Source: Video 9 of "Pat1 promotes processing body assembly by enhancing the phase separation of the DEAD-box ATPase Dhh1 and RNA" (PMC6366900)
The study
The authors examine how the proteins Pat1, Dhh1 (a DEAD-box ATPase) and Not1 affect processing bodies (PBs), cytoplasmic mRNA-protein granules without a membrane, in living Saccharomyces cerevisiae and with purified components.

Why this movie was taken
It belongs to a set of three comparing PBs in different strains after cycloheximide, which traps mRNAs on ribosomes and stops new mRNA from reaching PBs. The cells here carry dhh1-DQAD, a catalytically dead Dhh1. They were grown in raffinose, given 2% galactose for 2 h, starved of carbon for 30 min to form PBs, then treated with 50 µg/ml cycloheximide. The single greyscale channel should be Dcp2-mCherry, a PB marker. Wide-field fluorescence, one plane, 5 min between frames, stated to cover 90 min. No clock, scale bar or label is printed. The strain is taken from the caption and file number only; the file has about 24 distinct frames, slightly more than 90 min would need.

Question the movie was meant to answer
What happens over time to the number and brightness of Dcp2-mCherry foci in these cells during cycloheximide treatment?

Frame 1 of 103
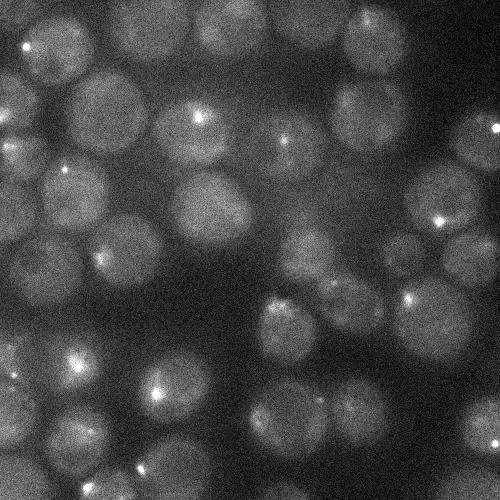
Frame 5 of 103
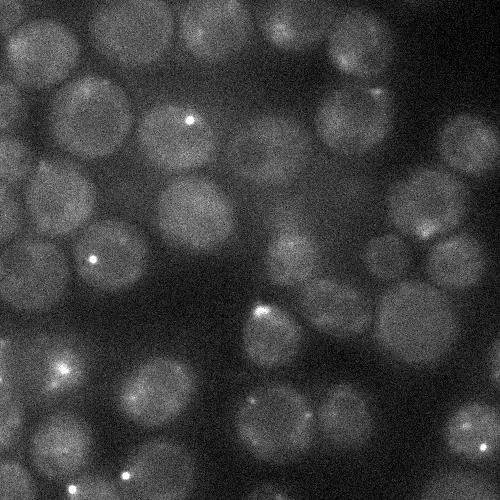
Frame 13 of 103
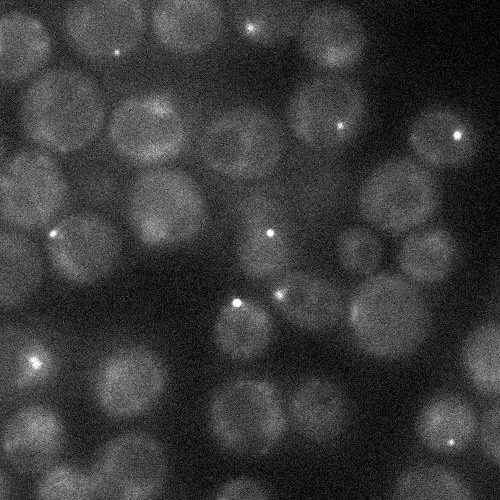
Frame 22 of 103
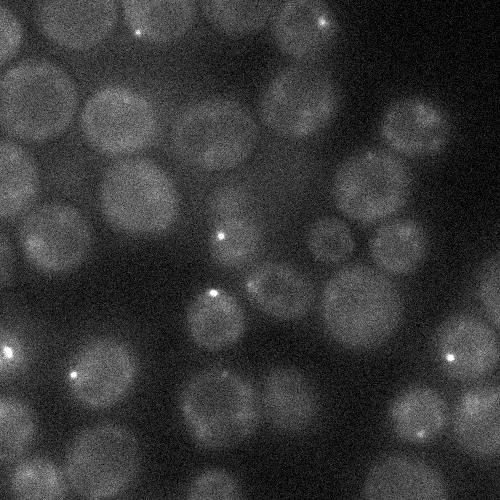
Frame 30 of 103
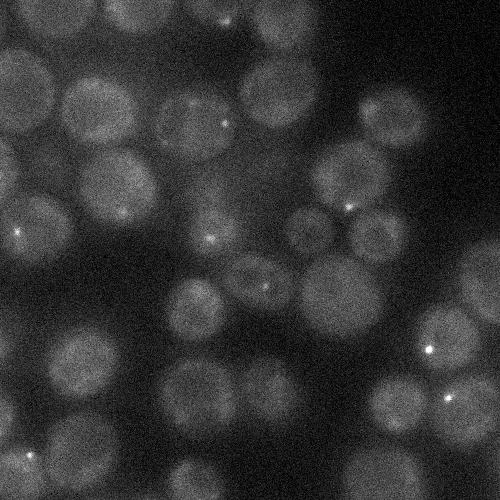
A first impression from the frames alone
One PB stays at the same cell margin and fades in graded steps until it is gone. The frames show a compact Dcp2-mCherry focus at the lower margin of this cell in six successive images (frames 1, 5, 9, 13, 20, 22). It is bright in the first three, weaker at 13 and 20, fainter still at 22, and absent or barely visible at 26 and 30. No clear focus is seen in this cell afterwards. The notes stress PBs blinking through the focal plane, but this PB hardly moves and its signal declines progressively. Inference: it may be the cleanest example here of true in-place shrinkage, meaning dhh1-DQAD PBs can lose material gradually over about 25 nominal minutes through an ATPase-independent route such as mRNA decay or another remodelling factor. Slow axial drift of the PB could look the same.

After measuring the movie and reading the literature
One RNA granule halves; its end is unclear
In one yeast cell with a catalytically dead Dhh1, a single processing body lost nearly half its Dcp2 signal in one 5-minute step while staying sharp, but whether it then dissolved or merely left the focal plane cannot be settled from this single-plane movie.

What cannot be tested comes first: this is one focus in one cell, imaged in one plane every 5 min, with its first three images clipped at white. No z-stack exists, and nothing here tests mRNA decay or another remodelling factor.

Cycloheximide stops new mRNA from reaching processing bodies (PBs), which then disassemble, a process active Dhh1 speeds up. A PB fading in place in dhh1-DQAD cells would show loss without Dhh1 catalysis. The PB chosen by the first reader is real and sits at the lower margin of its cell in six successive images.

Its peak falls, but not in even steps. Between 10 and 15 nominal minutes its total signal drops by about 40-50% (7,650 to 4,540 units), while its width stays narrow (sigma 2.30 to 2.11 px) and the cytoplasm does not change. An optical simulation shows that a spot this narrow should keep nearly all its signal, so defocus alone is an unlikely cause. Signal probably left the spot (about 75%), through partial dissolution, splitting, or, less probably, replacement by another PB.

From 15 to 25 min the total does not clearly fall (4,540, 3,790, 4,740), although the spot broadens at 25 min. It is missing at 30 min, and a diffuse blob lies near the site at 35 min; none of 15 later images of this cell has one as strong. This favours drift out of the plane, but only modestly: broadening by defocus should have cost more signal than was lost at 25 min, and the blob could be another PB. 'Halved, then out of focus' is about 45%; 'halved, then dissolved' about 30%.

The count speaks against a general rule. Of seven sharp pairs that could be linked in this movie, four belong to this focus; the other three, from other foci, kept 89-96% of their signal. The one covering the same interval was itself clipped, so it is a weak control. Neither comparison movie gives a secure repeat: wild-type foci vanish too fast and Pat1-overexpression foci are too crowded to link.

Slow PB loss in this mutant is already in print. The source paper's text says negligible turnover, but Figure 6-figure supplement 1C plots dhh1-DQAD PBs falling to about 45% at 25 min. Mugler et al. (PMC5096884) reported slow disassembly using z-projections. What remains is one uncorroborated intensity trace.

Verdict: a real halving in one focus, an unresolved end, and a known population behaviour.

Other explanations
A. Loss of signal followed by real dissolution at 25-30 min, about 30%. For: empty at frame 26; PB counts fall over this period. Against: no measured fall in total from frame 13 to 22; blob at frame 30, unless that is another PB. A smooth fade throughout, as first described, is less likely (the drop is concentrated in one interval).
B. Identity change: one PB leaves and another takes its place between images, about 15%. For: 5-min gaps; a second focus in this cell was sharp at frame 5 and diffuse in neighbouring images; some movement along the margin. Against: nearly the same site over six images.
C. Defocus throughout, about 7%. Against: no broadening at the 9-to-13 step and the simulation. The simulation is idealised and uses an assumed 65 nm pixel and a 0.1 um object.
D. Bleaching or display change, about 3%. Against: cytoplasm unchanged across the step. The neighbouring focus that kept 96% is a weak control, because it was clipped in both images (7 and 18 pixels).

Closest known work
PMC5096884 (Mugler 2016, passages read): nearest. Dhh1-DQAD PBs disassemble slowly in cycloheximide (60% by about 80 min against about 20 min for wild type), shown as projections of 8 z-planes; Dcp2-mCherry foci were also followed; Dcp2 is static by FRAP; mRNA decay is argued not to fail completely. Differs: counts, not one focus's intensity and width.
PMC6366900 (source, passages read): same drug and mutant; counts only.
PMC4522596 (Kroschwald 2015, passages read): P bodies disassemble in cycloheximide; no Dhh1-DQAD in passages read.
Left as new: only one uncorroborated intensity trace.

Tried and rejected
Counts against generality: of 7 linked sharp pairs in movie 9, 4 are this focus itself; the other 3 kept 96%, 92% and 89%. Against my first reading: frame 22 lost less aperture signal than simulated defocus predicts, and the unstable frame-30 fit had been read as conserved signal; both lowered the defocus probability. Synthetic foci of 4,000 units are visible up to sigma about 4.5 and nearly lost at 6-8 px, so absence at frame 26 is not proof of dissolution. Time-binned brightness of sharp foci (medians 4,750; 7,946; 5,205; 3,932; 3,378) is not monotone and is biased by clipping, focus and selection. A possible movie 8 match was dropped because identity was unclear.

